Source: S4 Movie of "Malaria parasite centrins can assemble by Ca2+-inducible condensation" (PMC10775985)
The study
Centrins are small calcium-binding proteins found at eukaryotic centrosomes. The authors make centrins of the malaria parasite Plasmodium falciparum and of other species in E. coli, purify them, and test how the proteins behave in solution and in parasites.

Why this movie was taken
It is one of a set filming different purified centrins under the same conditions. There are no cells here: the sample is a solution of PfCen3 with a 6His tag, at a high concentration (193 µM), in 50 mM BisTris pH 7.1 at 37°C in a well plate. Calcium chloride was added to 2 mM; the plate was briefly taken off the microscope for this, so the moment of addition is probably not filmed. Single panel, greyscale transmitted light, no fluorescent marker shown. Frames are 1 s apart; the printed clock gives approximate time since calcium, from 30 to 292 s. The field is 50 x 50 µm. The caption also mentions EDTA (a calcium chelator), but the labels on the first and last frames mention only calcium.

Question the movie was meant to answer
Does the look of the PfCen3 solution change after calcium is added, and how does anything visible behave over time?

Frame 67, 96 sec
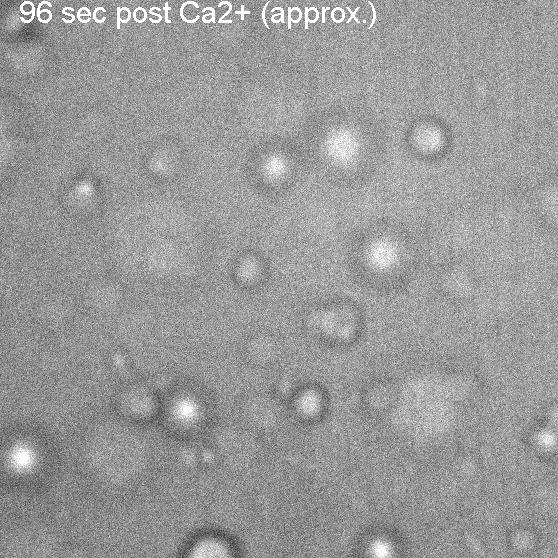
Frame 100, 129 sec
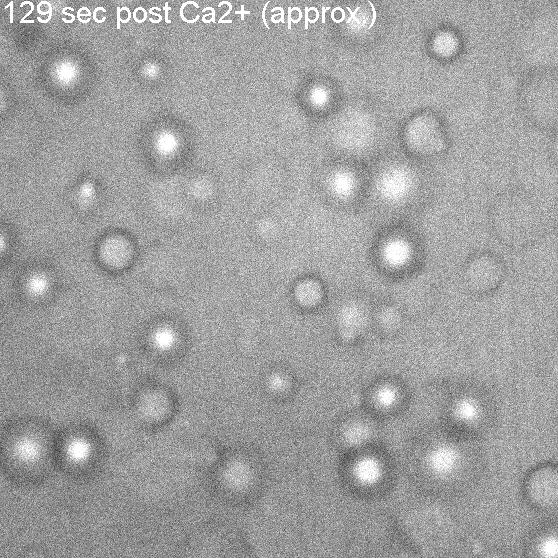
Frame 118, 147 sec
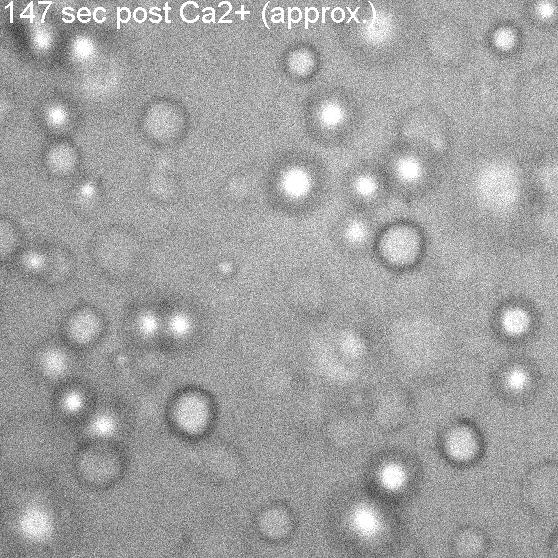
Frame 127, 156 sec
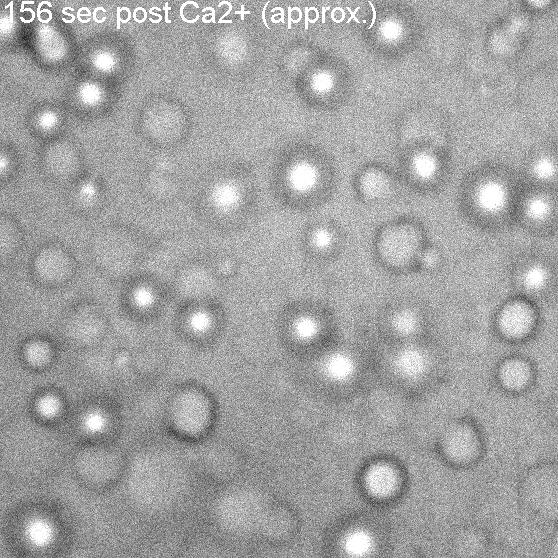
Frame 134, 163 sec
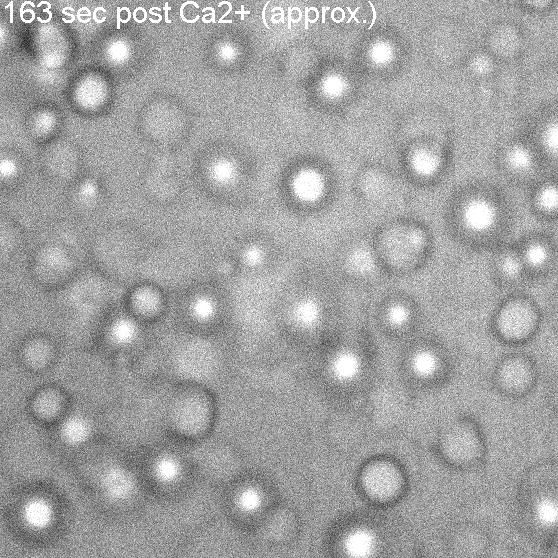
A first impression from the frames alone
PfCen3 droplets lose the ability to coalesce within about two to three minutes of calcium. Frames: two touching droplets share one rim and show a smooth rounded upper outline within about 4 s near 90 s. A pair of similar size at lower left joins at about 175 s and still has a waist at 292 s. Late beads touch in chains and clusters and keep their complete outlines. Knowledge: liquid droplets of one size should relax at one rate unless viscosity, elasticity or surface tension changes. Inference: the protein-rich phase probably stiffens or gels very quickly. This would matter because a calcium pulse could then leave a lasting centrin scaffold instead of a reversible liquid. A persistent fluid film or pinning to the glass could contribute.

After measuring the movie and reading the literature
Calcium-induced centrin-3 droplets stop merging within minutes
Droplets that malaria centrin-3 forms after calcium merge and round up in seconds at first, but after about three minutes they merge only partly or just stick together, a hardening that the authors already report for this same movie.

No test of material state (FRAP, rheology, forced contact) is available, and the compared pairs are not matched for size or surface contact. What follows is shape over time in one PfCen3-6His film, with four comparison films.

Calcium turns the protein into droplets that sink into view. The first reader compared a pair merging near 90 s with one joining near 175 s that never rounds. The observation holds. Three of three joinings followed between 88 and 150 s become one rounded or oval body in about 3-8 s; the earliest is cut by the image edge. Neither of two pairs joining near 175 s becomes round. One loses its waist over 20-30 s and stays oval; the other keeps a 53-54 px length and a shallow waist from 229 to 291 s. From 233 to 289 s I found no clear merger among 41 listed disc pairs, though this list includes duplicates and overlaps, and one cluster is ambiguous. Strips from the PfCen1 film do show at least four mergers among 16 sites at 153-213 s. The loss is gradual and uneven, and partial joining persists to about three minutes.

Stiffening is the best explanation but is inferred. The rod alone would not prove it: PfCen1 and HsCen2 mergers on the well bottom also stay elongated, although EDTA dissolves these proteins. Against pinning, the rod was still turning while its lobes were distinct, and a wandering droplet carried an unfused bead for 63 s. PfCen3 at 32.5 C keeps wetting and joining past 300 s, and PfCen3 beads survive EDTA unfused. A skin or adhesive film is not excluded. One result cuts against generalising: tag-free PfCen3 leaves little turbidity after EDTA (S3E Fig), unlike the 6His protein (S4A Fig). The tag or the smaller amount of condensate may contribute.

This is not new. The authors cite this movie for the lack of late fusion, attribute it to maturation, add the cooler film, and plot the growing EDTA-resistant fraction. A reviewer raised the point and got the same answer. The nearest other paper I opened, PMC8924231, simulates aspherical arrest when bonds strengthen faster than droplets fuse.

What remains is rough fusion times and frozen intermediate shapes. Whether arrest precedes EDTA resistance needs EDTA added at 3-4 min to this sample, ideally also without the tag. A lasting scaffold in parasites is untested.

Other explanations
1. Surface pinning: about 10% as main cause, about 50% as contributor to the rod's shape. For: settled HsCen2 and PfCen1 mergers stay elongated though EDTA dissolves them. Against: the rod was still turning with distinct lobes; a mobile doublet does not fuse for 63 s.
2. Film, skin or charge barrier with a liquid interior: about 10-15%. For: late beads adhere with no neck. Against: the two 175 s pairs did form necks, then stopped. Skin-first gelling is not excluded.
3. Apparent contact at different heights, or focus: under 5% as main cause, but it does inflate the 41 candidate pairs. Against: the doublet moves together and the rod is constant after refocusing.
4. Size difference: under 5%; early droplets do not look smaller (visual, edge-cut), and larger ones should relax more slowly.
5. Depletion of protein or calcium changing surface tension: under 5%, untested; does not predict the temperature effect or EDTA resistance.
6. 6His-tag crosslinking as the cause of hardening: a version of the best explanation, cannot tell. S3E is compatible with it, but no tag-free movie was available.

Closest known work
PMC10775985 (source, opened): same movie, observation and explanation; it gives no fusion times or shapes.
PMC8924231 (opened at passages): simulations where aspherical arrested condensates form when strong bonds build up faster than fusion; same principle, not centrin, not experimental.
Not opened, title/abstract only: PMC8514506 (viscoelastic fusion dynamics); PMC10367440 (MAP65 condensates gelate over time); PMC11788481 and PMC7360371 (sticker-spacer arrest of coalescence); PMC7465447 (Toxoplasma centrins).
Left as new: only rough fusion times and the frozen intermediate shapes.

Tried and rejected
Moment-based aspect ratios for the rod before frame 156 (tracker on one lobe) and after refocus (contrast inverts); rim-to-rim widths in a check (picked neighbours); automatic orbit angle of the bead (jumped). Repeated frames and drift as explanations. Automatic pair matching alone: 26 of 41 pairs were unmatched at the end because of new overlying beads, movement or false detection, so these were inspected as strips and none was a clear merger. First script failed on an import.

